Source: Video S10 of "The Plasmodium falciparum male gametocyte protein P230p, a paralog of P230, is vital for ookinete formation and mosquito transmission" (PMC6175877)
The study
The authors disrupt genes for surface proteins of the parasite's sexual stages in the human parasite Plasmodium falciparum and the rodent parasite P. berghei, and examine gametocytes, male gametes and mosquito stages.

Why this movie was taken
The text cites Videos S7-12 for P. berghei, with a double mutant lacking both p230 and p230p (PbΔp230Δp230p). The caption gives only the video number, so it is unsure whether this one shows the double mutant or a control line. By the methods, a drop of tail blood from an infected mouse is diluted in activation medium and viewed live in a Bürker counting chamber, about 12-20 min after activation. It is a single bright-field view with no fluorescent marker; the pale straight lines are the chamber grid. The round cells are mainly red blood cells. Frame interval and scale are not given.

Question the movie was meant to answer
Do activated male gametocytes release moving male gametes (exflagellation), and how do these interact with surrounding red blood cells?

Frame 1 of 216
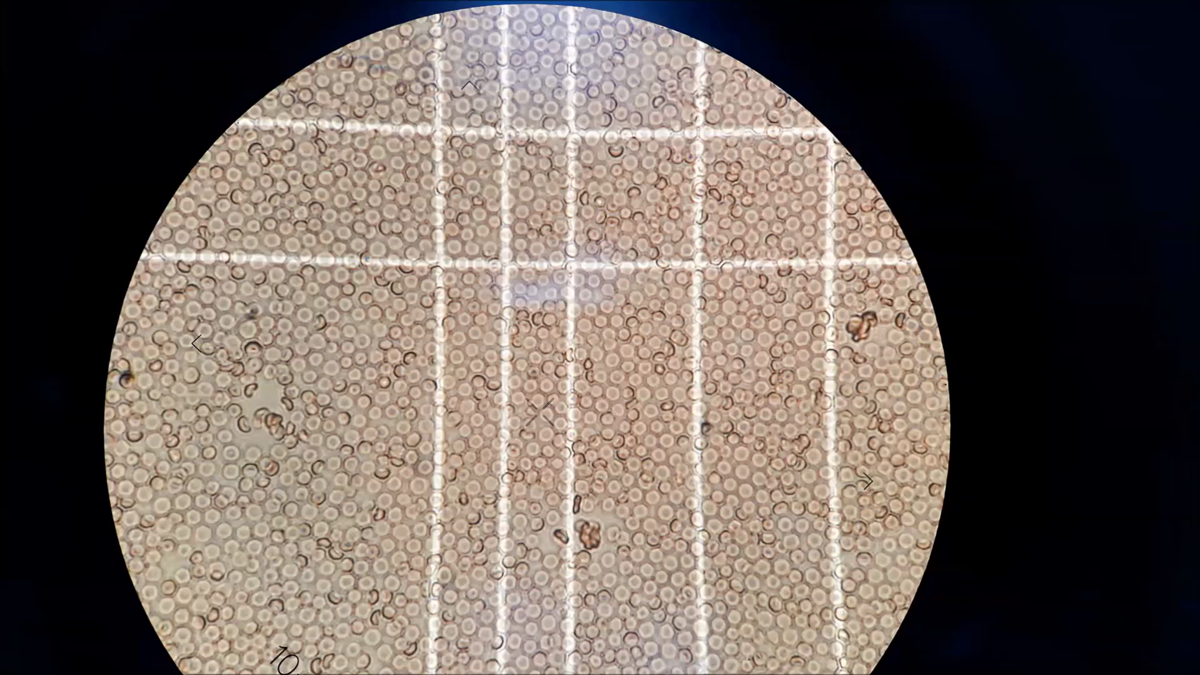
Mouse red blood cells have settled into a nearly continuous single layer, and hidden among them are a few *P. berghei* gametocytes, the sexual forms that normally wait in the blood for a mosquito. Activation medium imitates the mosquito gut: a cooler temperature, higher pH and xanthurenic acid. From other work, each male gametocyte then replicates its genome three times in about 10 minutes, assembles axonemes, breaks out of its host cell and releases up to eight flagellated gametes. Their beating usually drags neighbouring red cells into a tight cluster, an exflagellation centre, because the gametes stick to red cell surfaces. P230 and P230p are surface proteins of the 6-cysteine family, so the test is whether males lacking them still exflagellate and still grip red cells; whether this sample is the mutant or a control is uncertain.

Most red cells lie flat and separate as pale-centred discs. A few stand apart as compact groups of tilted, overlapping cells, notably one near the right edge and one lower in the centre, with a looser group beside a cell-free gap on the left. These are probably exflagellation centres, but passive clumping would look the same in a still. Gametes are too thin to resolve here, so jostling of the clustered cells must supply the evidence.

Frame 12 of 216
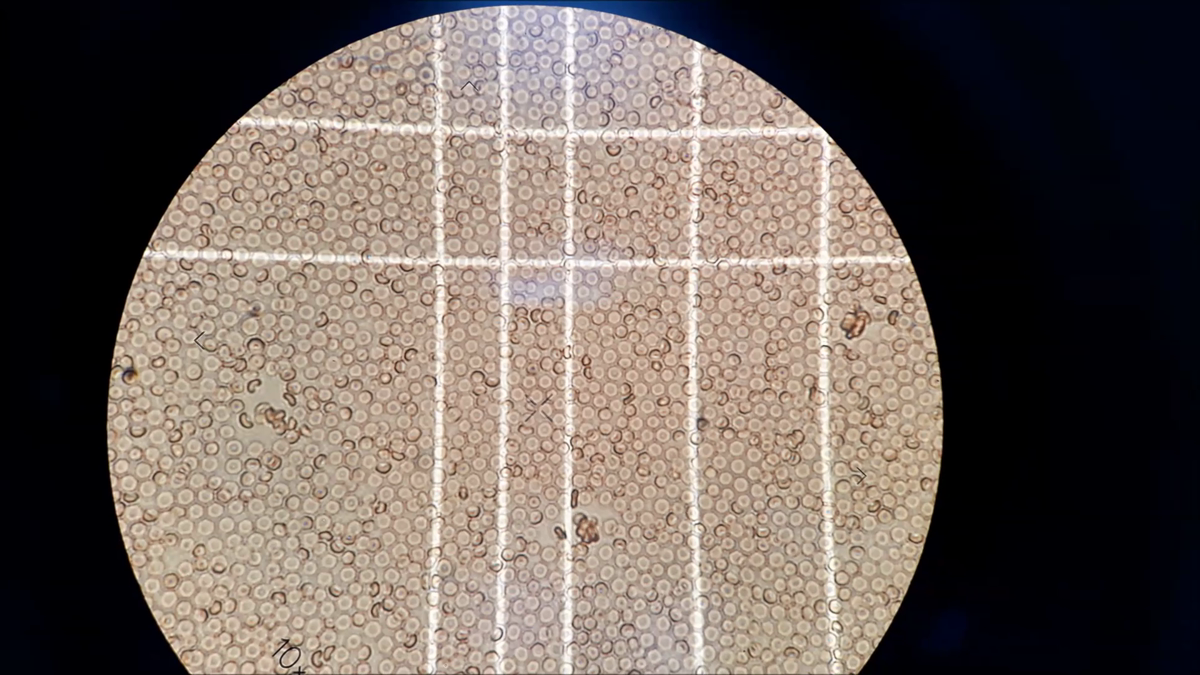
Red cells in all three clumps are being shifted from within, which favours live exflagellation centres over passive clumping. In the right-hand cluster a dark, tilted cell at the upper edge swings over and a small projection appears above it, although the pile keeps its slanted outline. In the lower cluster the inner cell edges realign, and in the left-hand group the core cells slide over one another. Once the shift shared with the grid is removed, the picture changes nearly three times as much from frame to frame inside each clump as in the flat layer, whose cells keep their places. Drift of the fluid would carry neighbours along too, so the force probably arises inside the clumps, from axoneme-driven beating of male gametes or of flagella still attached to the parent cell.

The clumps stay together while they rearrange, which fits gametes gripping the red cells as well as stirring them, though red cells may also be sticking to each other. None has clearly gained or lost cells, and no gamete is resolved, so release and swimming away remain unshown.

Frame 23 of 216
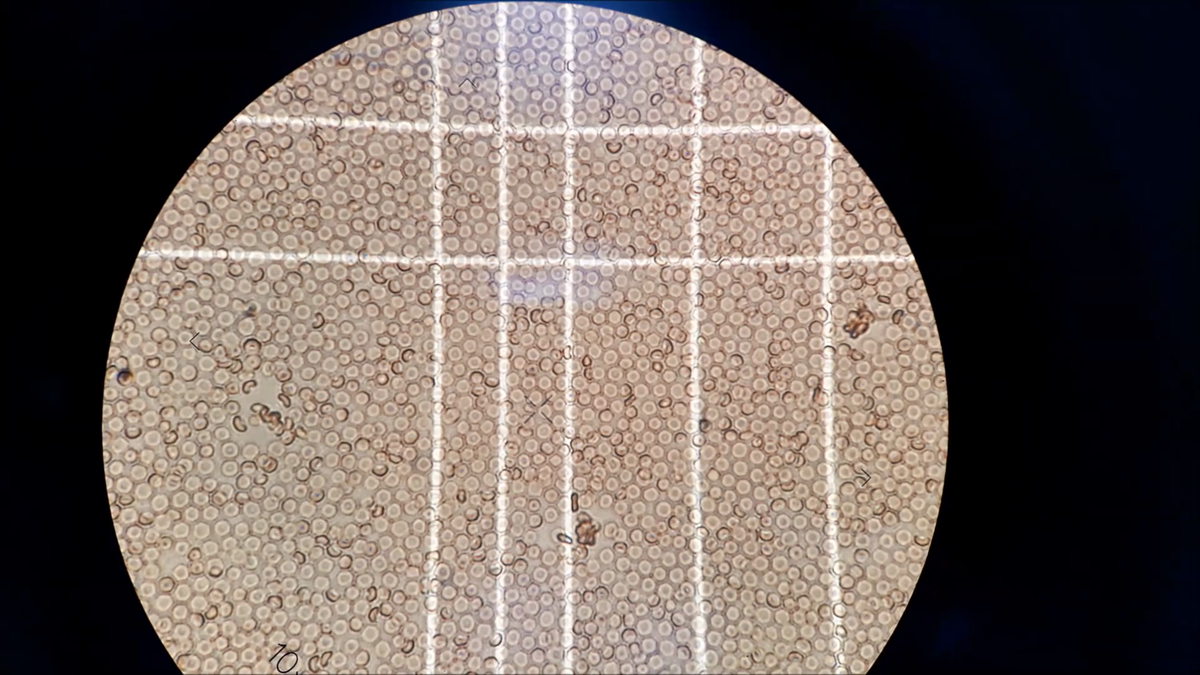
All three clusters are still being worked from within, so exflagellation is probably under way at several sites. The right-hand cluster's red cells keep re-tilting, and more of them become separately visible while the pile stays slanted and does not spread or break up. In the lower cluster a pale cell lifts at the top and another edges out on the right, and the left-hand group draws out into a longer slanted chain along the cell-free gap. The surrounding flat cells hold their places relative to the grid, so beating by axonemes explains this better than settling or one-way flow.

The force also reaches a cell that is not in a cluster. The edge-on red cell to the left of the lower pile swings from a steep slant toward the horizontal, and its near end moves a few tenths of a cell's width toward the pile. A flagellum may have touched or tugged it, or local stirring may have turned it. The loose tilted cells beside the right-hand cluster are not pulled in.

The clusters' cohesion under this agitation suggests gametes hold red cells, but red-cell stickiness could contribute, and no free gamete is resolved.

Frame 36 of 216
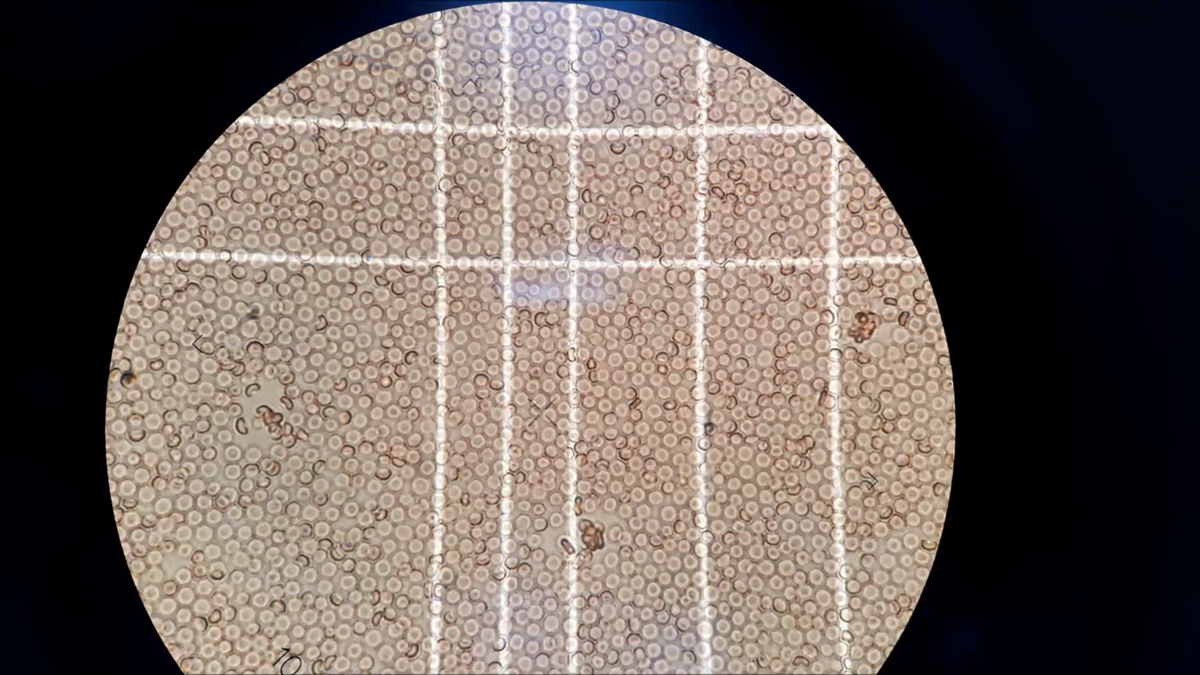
The male gametes, or flagella still attached to their parent cells, are probably still beating within all three clusters, because the red cells keep rearranging without the groups dispersing. The right-hand pile opens along its lower left, where separate short lobes of red cells now stand out. In the lower pile several cells line up side by side along the right flank. The left-hand group stays a slanted chain, but its upper end arches over and its core cells change overlap. Change inside the clusters is now about four to five times that in the flat layer, which stays put, so steady flow is an unlikely cause.

The edge-on red cell to the left of the lower pile stays swung toward it until about frame 31, then turns back to a steep slant and is not captured. Such a reversible swing suggests a brief tug or local stirring rather than lasting attachment. The edge-on cell above the pile turns paler as it tilts but stays where it was. The loose tilted cells near the right-hand cluster also remain apart. Grip therefore appears local and persistent, but no gamete is resolved and red-cell stickiness remains possible.

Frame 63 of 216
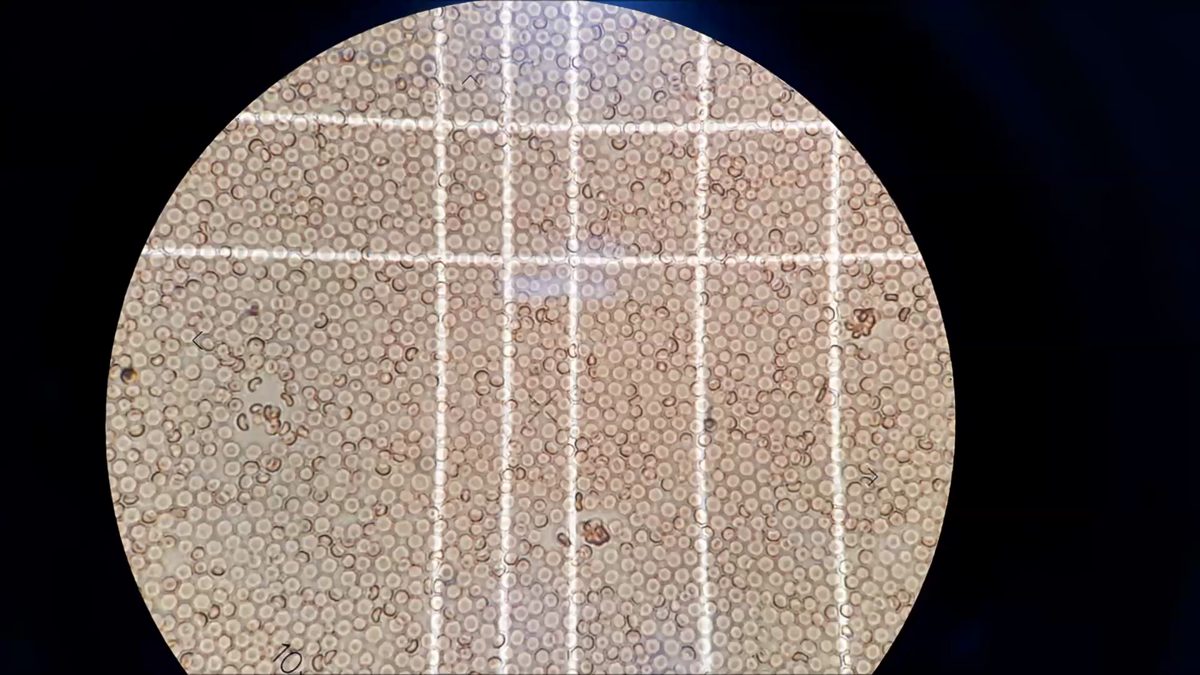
Beating probably continues in all three clusters, where the red cells are still being reoriented but stay together. The right-hand pile pushes out its lower-left lobes into a small fan of about three cells, which stays extended to the end of the interval while the flat cells around it keep their places. Axonemes pushing or pulling on attached cells would explain this, and the bare patch beside the pile may be where some of its cells came from, though that gathering was not seen. Its two edge-on neighbours remain outside, so any capture seems short-range.

The lower pile broadens from an upright block into a rounder one as its cells turn over. The edge-on cell to its left shifts slightly away again, and the one above it keeps its place.

The left-hand group loosens: the cell at its upper end stands apart from the core, while the rest stays in contact along the gap. Attachment there may be weaker, or its gametes may be slipping free, but no gamete is resolved and detachment cannot be confirmed.

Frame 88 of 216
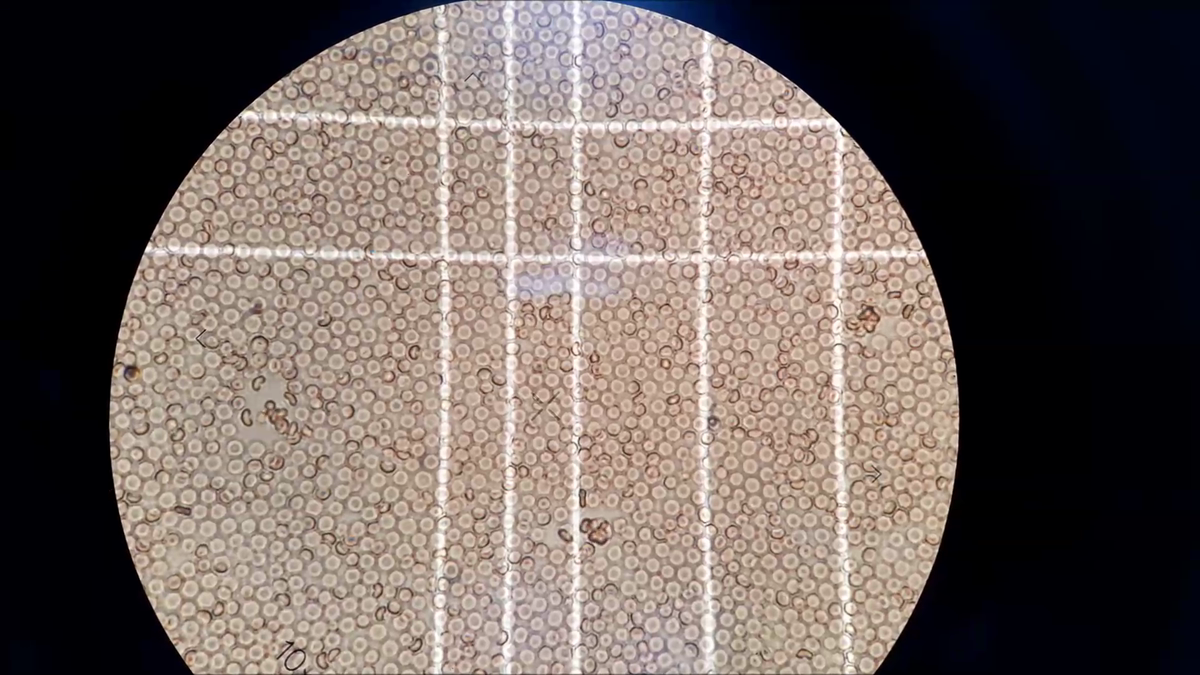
The left-hand group pulls together again, its scattered cells gathering into a tight slanted chain beside the cell-free gap. That weakens my earlier suggestion that its gametes were slipping free: the loosening was more likely one phase of continuing movement, with red cells still tethered to a beating gamete or parent cell.

The lower pile does the opposite. Its dense block opens until individual red cells can be told apart, yet they stay in contact, so the beating is probably reorienting them rather than releasing them. In the right-hand cluster, the main pile keeps changing shape while two cells trail from its lower left, as if loosely attached.

One red cell in the flat layer, well below the left-hand group, turns from flat to edge-on within a few frames around frame 65 and then stays upright. A free gamete or a parasite beneath it could have tipped it, but so could local fluid movement, and nothing is resolved there. The rest of the flat layer holds its place, and the separate edge-on cells beside the right-hand and lower clusters are not captured. Sustained motion supports exflagellation with grip on red cells, but free gametes are still unresolved and red-cell stickiness is not excluded.

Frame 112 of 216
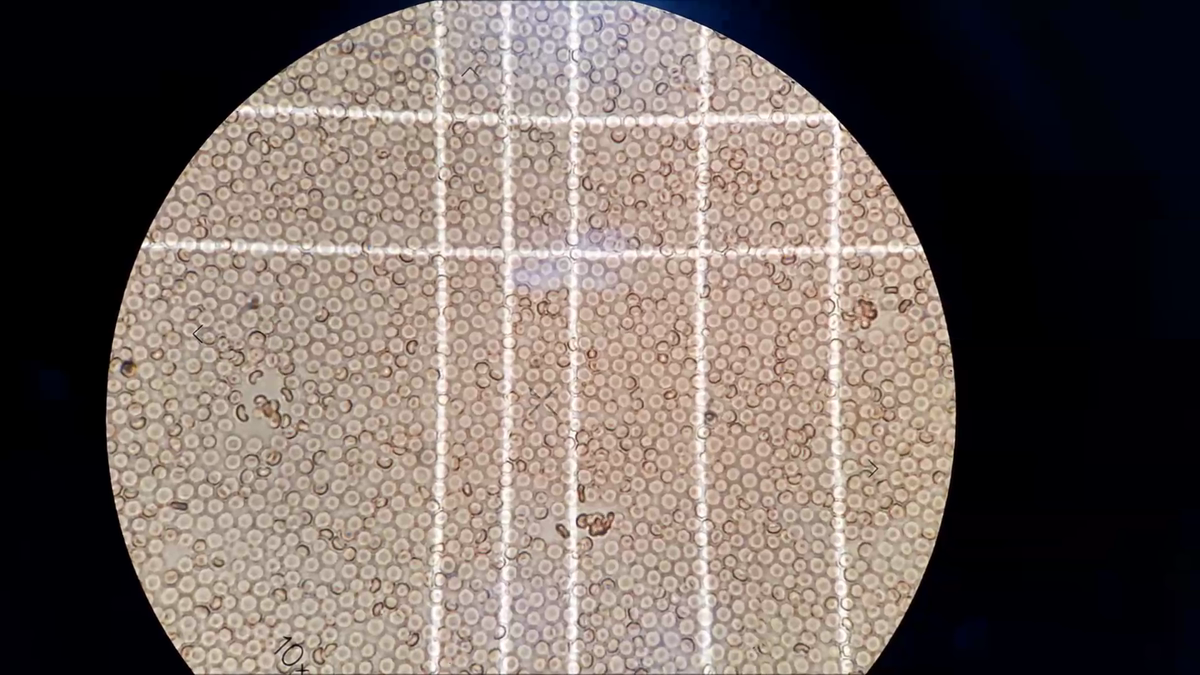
The red cells are still being pulled about within all three clusters, so male gametes or flagella attached to their parent cells are probably still beating. In the lower cluster the open group first packs into a dense knot with one cell curled against its left side, then stretches sideways into a short row with its cells still touching. Gathering and extending the same cells fits tethering to a moving flagellum better than progressive breakup, so the opening in my last note was probably another phase of this cycle.

The main right-hand pile becomes more compact and rounded, while the two cells at its lower left stay extended and joined to it. They have held on through repeated changes of the core, so their attachment is firmer than their trailing position suggested. The left-hand group stays a slanted chain beside its gap and keeps changing overlap, with separate crescent-shaped cells standing around it.

The red cell tipped edge-on below the left-hand group remains upright, and the edge-on cells near the right-hand and lower clusters remain uncaptured. Grip still appears local, but no free gamete is resolved and red-cell stickiness could contribute.

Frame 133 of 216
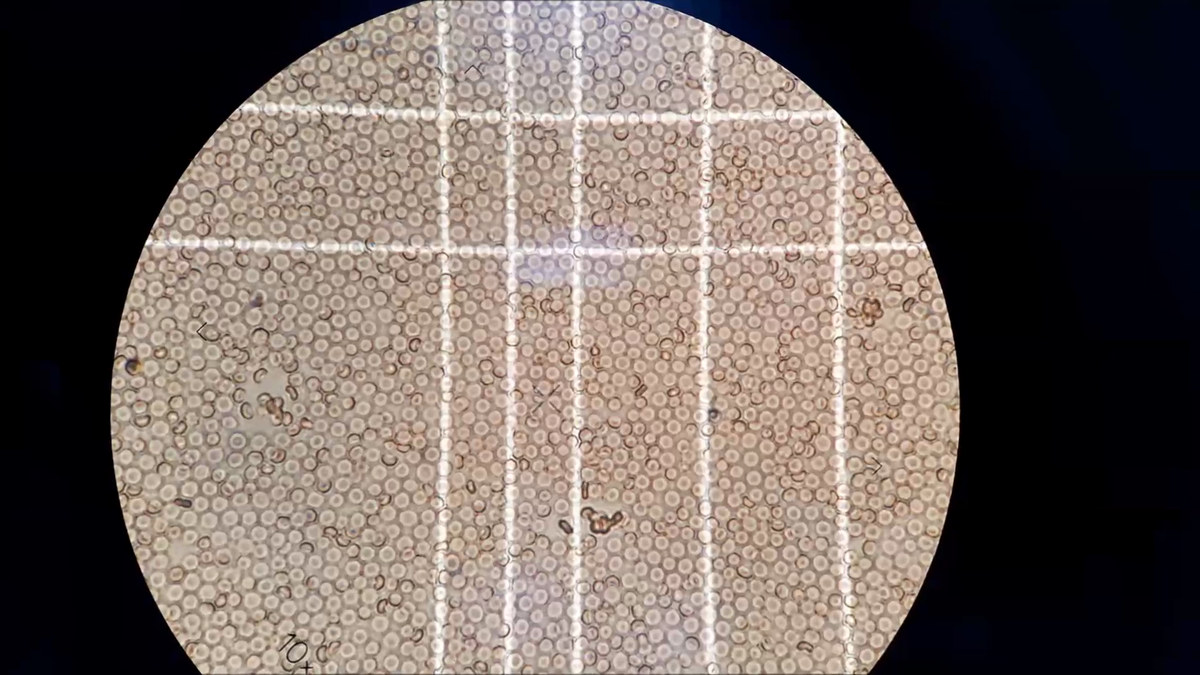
The red cells in the right-hand cluster are still being turned from within, and the packed pile opens into a lobed rosette whose cells seem to radiate from a shared centre. That layout would suit red cells held around one exflagellating parent cell, with its beating flagella tilting them outward, though no parasite is resolved in the middle. The cells that extend to the left stay joined to the pile, and one of them turns edge-on, so they are probably still tethered.

In the lower cluster, the short row bends into a dense core with a cell arm on each side. The arms stay joined to the core, which again fits tethering under continued pulling. The left-hand group changes least of the three, remaining a small slanted chain beside the gap, but it still moves about three times as much as the flat layer, so its beating may be weaker rather than absent.

Neighbouring edge-on cells remain uncaptured and the flat layer holds its place. Grip still looks local, and red-cell stickiness remains possible.

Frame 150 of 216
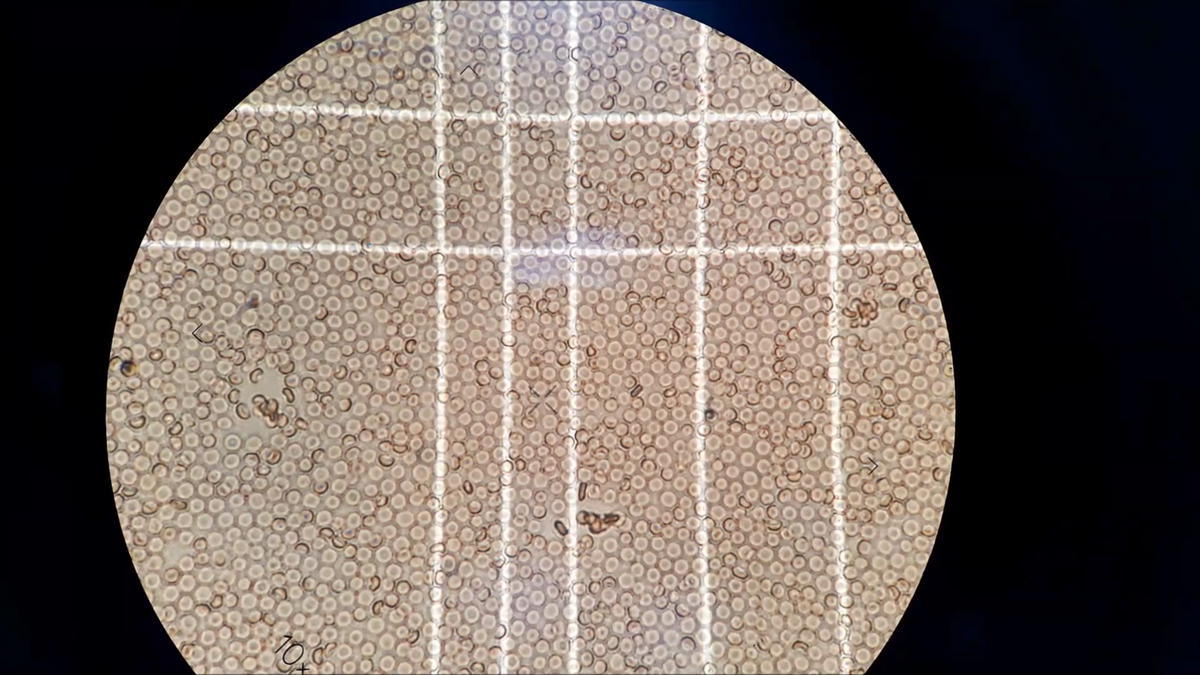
The right-hand cluster's red cells are still being driven by force from inside the pile, probably axonemes beating on or near one parent cell. Its lobed rosette closes into a dense, rounded mass by about frame 140 and then opens again, with no clear loss of cells. This quick reversal supports tethering more than the start of break-up, although the parasite proposed at its centre is still unresolved.

In the lower cluster, the left arm folds toward the core while the right stays extended, leaving a flatter row; this is the most vigorous of the three centres here. The left-hand group keeps rearranging at about four times the level of the flat layer, so it too is active. A flat red cell on its far side from the gap slides toward it by roughly a third of a cell's width and begins to tilt. A flagellum may be drawing it in, though fluid movement near the group could do the same.

The cell standing edge-on below the left-hand group starts to tip back. The edge-on cells next to the lower cluster are still not captured, and no free gamete is visible.

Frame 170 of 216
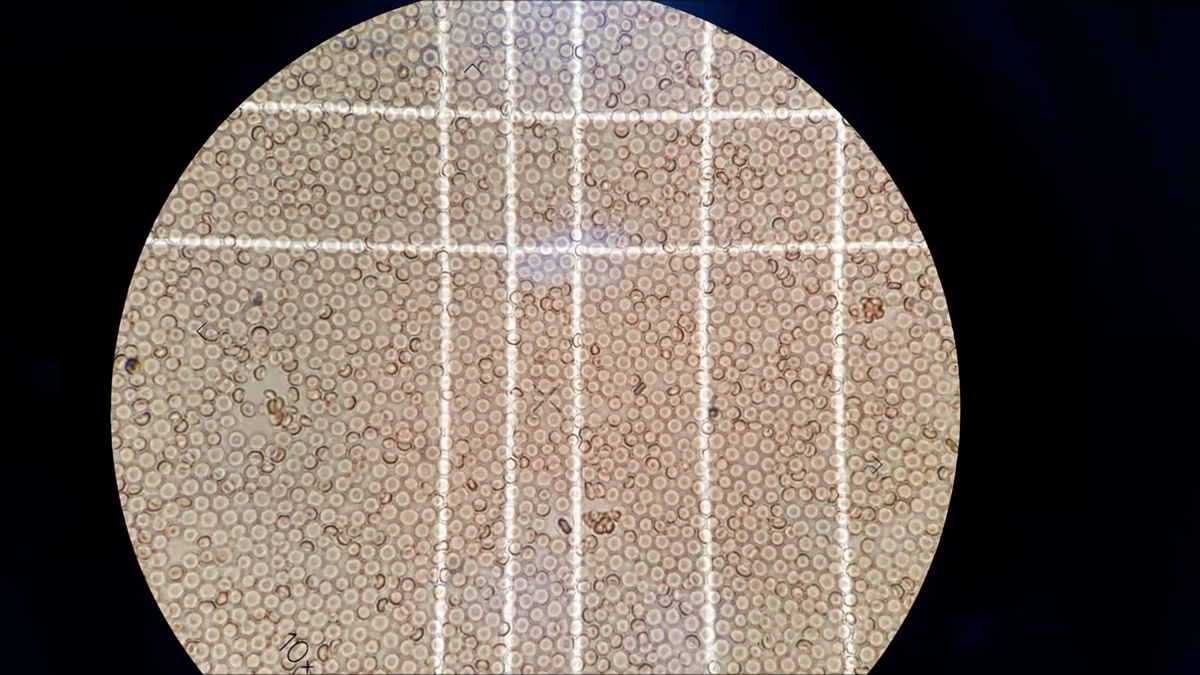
The left-hand group catches a neighbouring red cell. The flat cell that had been sliding toward it reaches its side, and at about frame 170 flips edge-on against the group while the angular cell next to it jolts. A beating flagellum hooking the cell would explain both, and this is the clearest sign so far that a centre can still gain a contact, though no flagellum is resolved.

The lower cluster's red cells are still being hauled about. Its core rounds up, the dark right arm stays out until about frame 164 and then shortens to a stub, and the left arm breaks into two or three paler cells that stay in contact. Such folding without visible loss of members supports cells tethered to a common source of pull. The edge-on red cell above this pile tilts abruptly near frame 163, becoming a paler outline beside a second tilted cell, but neither joins. The edge-on cell to the pile's left keeps its place.

The right-hand cluster keeps changing outline and ends as a compact lobed rosette. Recurrence of this layout fits a single persistent centre, though no parasite is resolved there. No free gamete is visible.

